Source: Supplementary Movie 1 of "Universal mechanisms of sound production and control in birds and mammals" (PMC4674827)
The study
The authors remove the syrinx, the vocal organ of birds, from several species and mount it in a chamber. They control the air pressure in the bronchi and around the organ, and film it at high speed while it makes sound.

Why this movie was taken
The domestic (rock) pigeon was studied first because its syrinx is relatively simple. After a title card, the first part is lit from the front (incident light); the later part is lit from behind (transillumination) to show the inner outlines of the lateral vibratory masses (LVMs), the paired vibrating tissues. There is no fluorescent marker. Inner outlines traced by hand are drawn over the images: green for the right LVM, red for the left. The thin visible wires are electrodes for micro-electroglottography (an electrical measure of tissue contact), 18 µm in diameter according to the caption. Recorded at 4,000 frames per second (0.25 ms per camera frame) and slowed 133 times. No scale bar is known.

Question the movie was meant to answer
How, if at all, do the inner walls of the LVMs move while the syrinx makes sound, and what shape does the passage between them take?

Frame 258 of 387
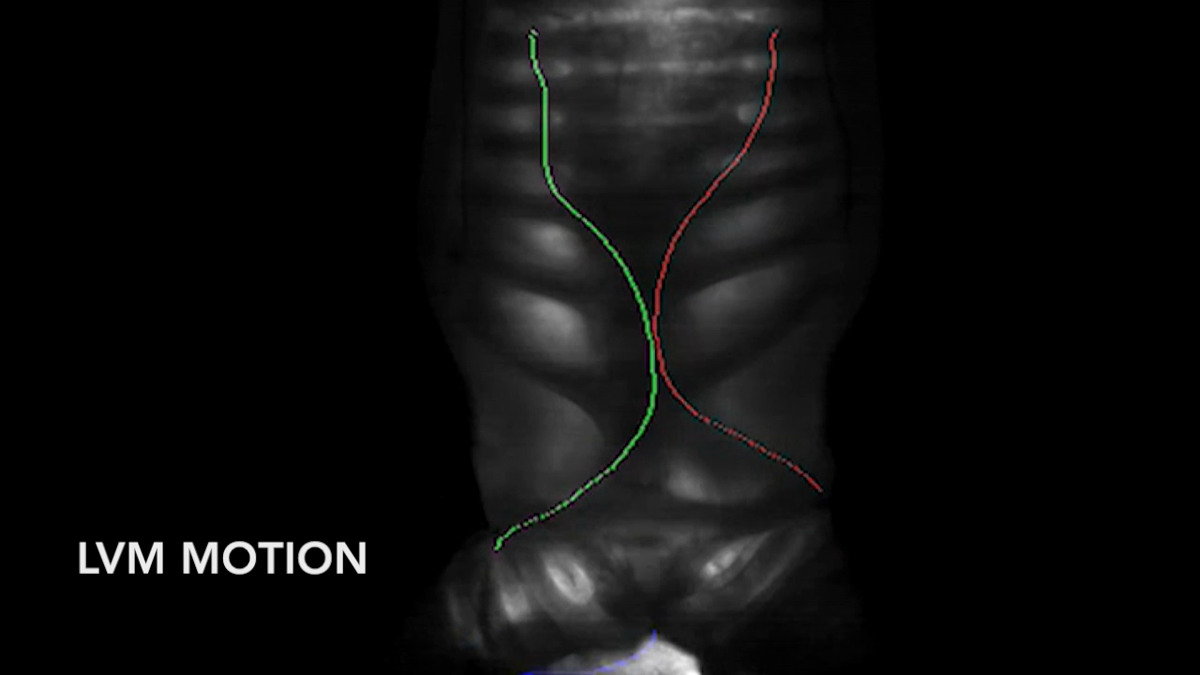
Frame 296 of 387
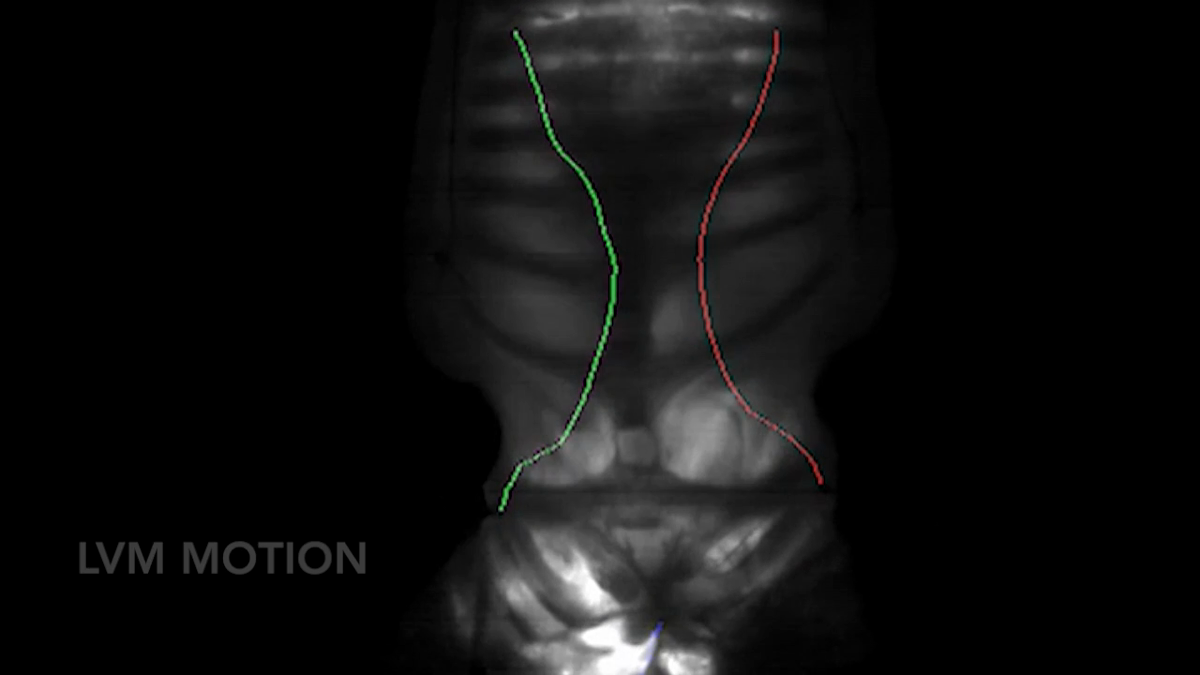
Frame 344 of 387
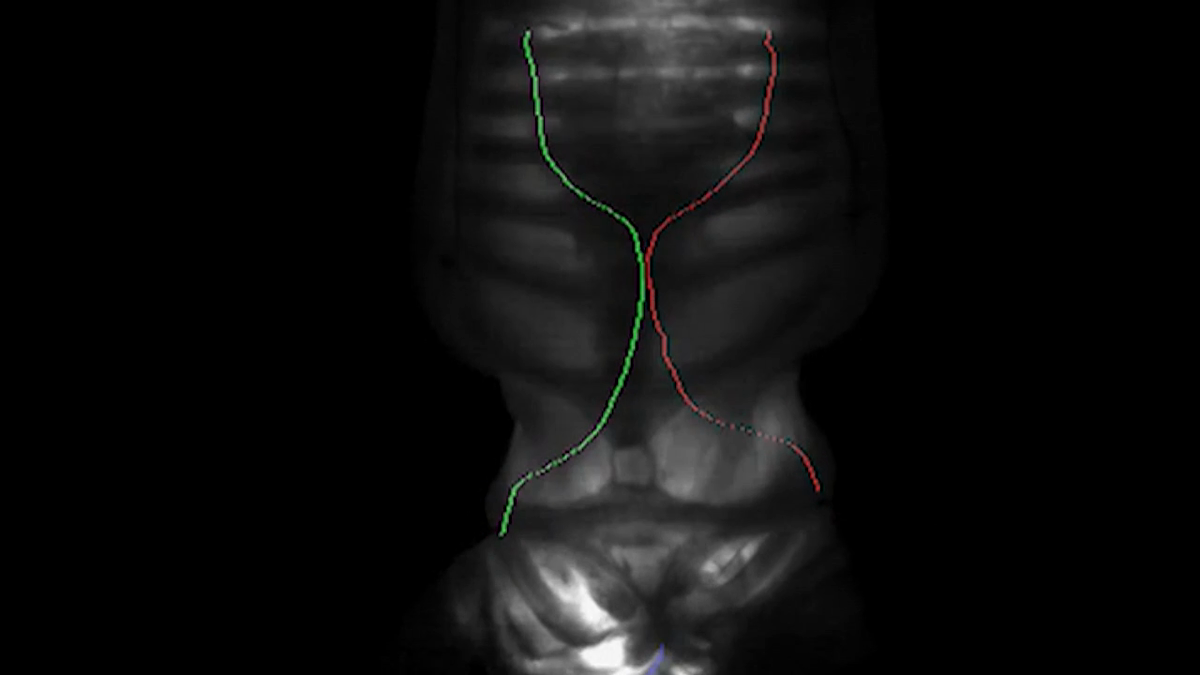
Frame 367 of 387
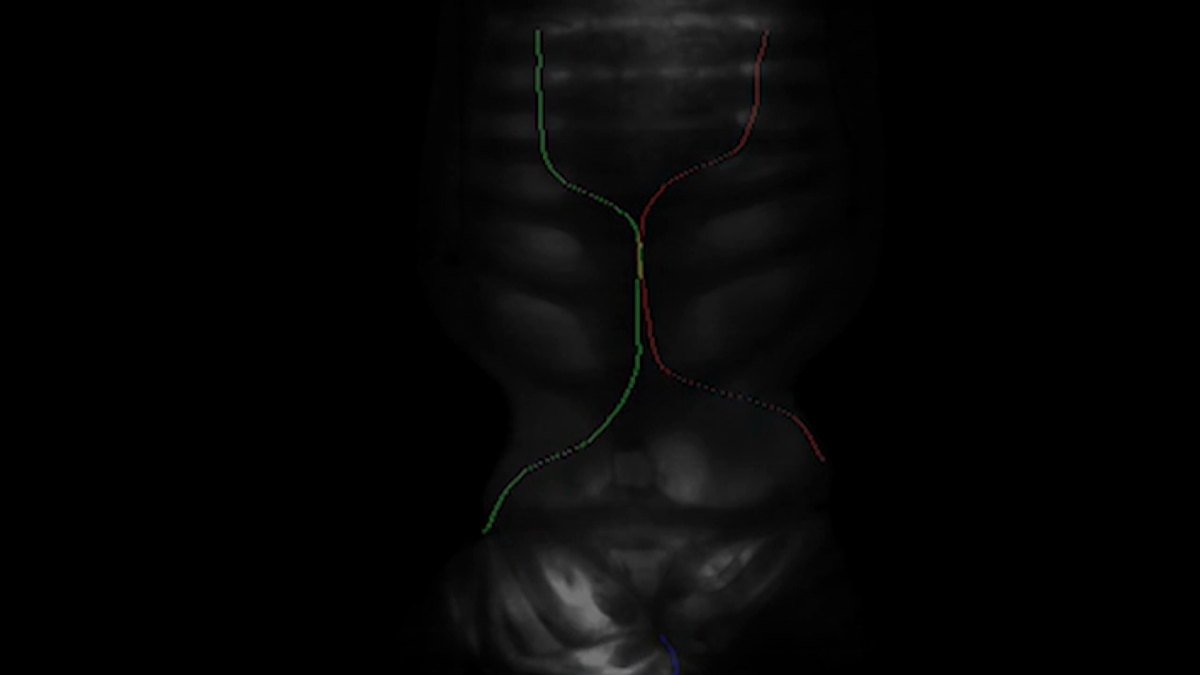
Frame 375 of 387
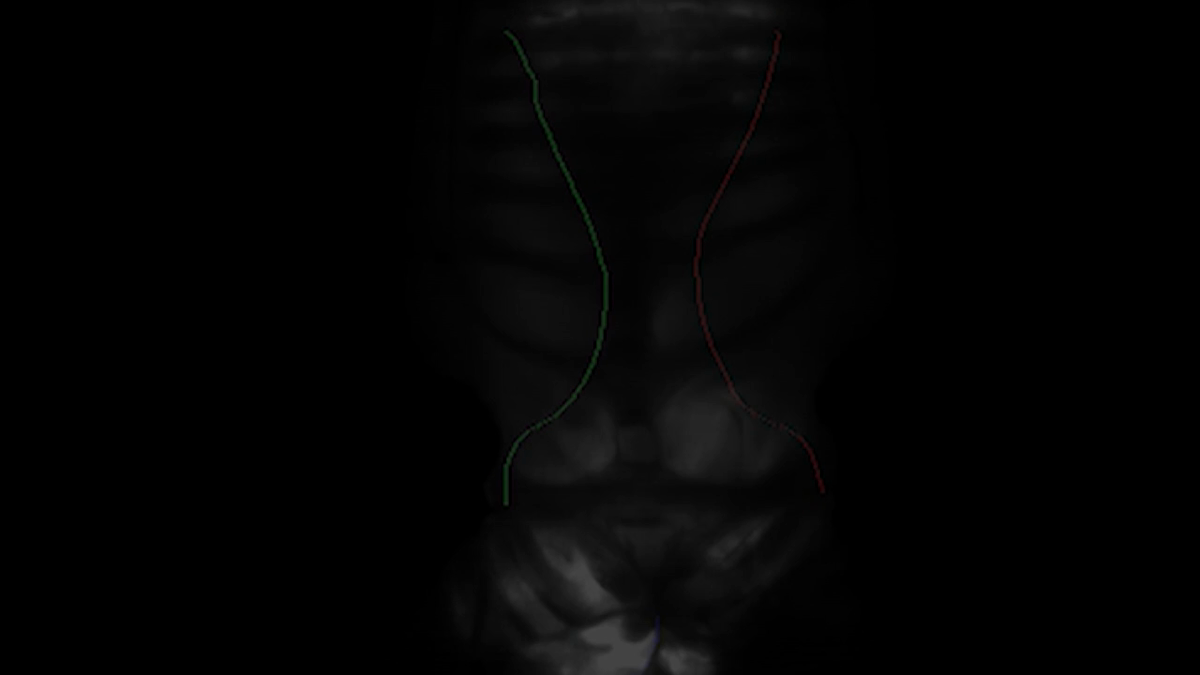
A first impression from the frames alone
A third vibrating wall in the bronchus swings at the sound frequency and may form a second, upstream constriction. Seen: a third hand-drawn line, not described in the caption, lies near the crotch at or after contact (264, 286, 319, 341). It swings far outward when the LVMs are open or closing (253, 275, 330, 352), and its tracing reaches the right LVM's lower end at 275 and 330. Known: medial membranes of the bronchi were long considered as possible avian sound sources. Inference: the medial wall is driven passively by falling bronchial pressure as air escapes. If it truly approaches the LVM base, it would throttle flow into that side during closing, adding a valve in series and perhaps sharpening flow shut-off.

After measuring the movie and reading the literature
Pigeon airway walls swing in each sound cycle
In the one pigeon voice-organ movie examined, what look like the soft inner walls of the two airways below the vocal tissues swing sideways once per sound cycle, just after the vocal tissues open widest; why they move and whether they choke the airflow is untested.

When a pigeon syrinx sounds, paired lateral masses open and shut the airway. Just below, the airway splits into two bronchi whose facing inner walls are thin and border the pressurised air sac. The movie carries a third, blue hand-drawn line there that its caption does not explain. Is it a moving wall, and could it act as a second valve?

Three things cannot be tested here: what the structure is, what pressure drives it, and whether it restricts flow.

The swing itself is real. In 5 of 5 traced cycles the line goes from a midline stub to far out over the right bronchus and back, at the period of the masses: 21.8 camera frames, about 183 Hz at the stated rate. It does not depend on the drawing. In untraced transilluminated frames a gap between the bronchi opens each cycle, and in front-lit frames a dark gap opens in 4 of 4 cycles with reversed contrast, spreading to both sides. The amplitude is less sure. The trace gives 1.5-2 mm by an estimated scale, but the front-lit gap edge moves less, and I found no brightness edge confirming the exact path.

The wall peaks 2-4 camera frames after the masses' mid-level opening peaks, in 4 of 4 cycles, and falls back after them in 5 of 5. It is still displaced when the masses first touch, then reaches the midline during contact. This suits a slack membrane pushed in when outflow lowers bronchial pressure, since excised larynges show a matching subglottal pressure swing. That cause is inferred; no within-cycle bronchial pressure was available, and phase cannot exclude an active wall.

The second-valve idea is weaker. In projection the right bronchus narrows to 10-63 of about 180 pixels, and the line comes within one pixel of the right mass's trace in 4 of 5 cycles. But it clearly crosses that trace in 2 of 5, so the two lie at different depths or one is mis-traced. The greatest displacement falls near widest opening, not at shut-off. A silhouette does not give lumen area.

No other movie clearly repeats it. One Barbary dove recording shows only weak motion at this level, but its gap is saturated; the tinamou shows unidentified pulsing near the crotch.

The paper draws the line, unlabelled, in Fig. 1c. The passages I retrieved do not discuss it; Figs 3-7 were not viewed. I found no direct report, but classic pigeon papers were unavailable. Verdict: a real, depicted but apparently unanalysed motion, probably passive; throttling is possible and untested.

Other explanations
1. True series valve. For: projected right lumen narrows to 10-63 of 180 px and the wall is still displaced when the y=360 gap is half closed, 5 of 5 cycles. Against: greatest displacement comes near widest opening and is already declining as the LVMs shut; a silhouette is not lumen area; front-lit excursion is smaller; lines cross clearly in 2 of 5 cycles, so depths differ or a trace is wrong. 12%.
2. Bronchial wall self-oscillating as a collapsible tube locked to the LVMs. For: large amplitude. Against: no independent timing seen, but phase cannot exclude it. 10%.
3. Whole crotch carried by movement of the syrinx. For: cartilage bands shift slightly each cycle. Against: much smaller than the gap opening, which spreads to both sides. 7%.
4. Light redistribution or shadow. For: even a cartilage ROI is modulated. Against: front-lit gap with reversed contrast. Under 5%.
5. Hand-tracing error. Likely to affect exact contact, crossing and full amplitude (about 50%), not the existence of the swing.

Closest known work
Nearest opened: PMC4674827 (source; passages, Figs 1-2, supplement text), same preparation, draws the contour in Fig. 1c. Left as new: only its measured timing against the LVM gap, the bilateral gap opening, and the partial lumen narrowing in projection.
- PMC7794390 (opened, passages): excised larynx; inverted subglottal pressure tracks glottal flow each cycle. Same likely driving pressure; no moving subglottal wall in the passages read.
- PMC7005288 (opened, passages): hummingbird medial tympaniform membrane, a thin lumen/air-sac bilayer; anatomy and heliox, no motion imaged.
- PMC6366696 (opened, passages): effect of sound-source position; nothing on medial wall motion in the passages read.
- Recalled, not opened, not found in PMC searches (leads only): Goller and Larsen 1997 pigeon endoscopy; Larsen and Goller 1999 syringeal vibrations; a 2020 PNAS syrinx continuum model.

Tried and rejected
- Edge contrast along the blue line: did not support the exact path, no positive control.
- ROI brightness periodicity: cartilage ROI also periodic, so not used as proof.
- Contact within 1 px (4 of 5 cycles) as proof of wall-to-LVM contact: rejected, lines cross clearly in 2 of 5.
- 'Midline throughout contact', in my first draft: wrong, the wall is still displaced at first contact. The draft's '3 of 4 cycles' contact count was also wrong.
- Dove as a clean negative: rejected, saturated gap and weak motion present.
- Front-lit outer width for phase: upper width too noisy.
- Literature: eight searches returned no direct report; the classic pigeon papers were not found there.

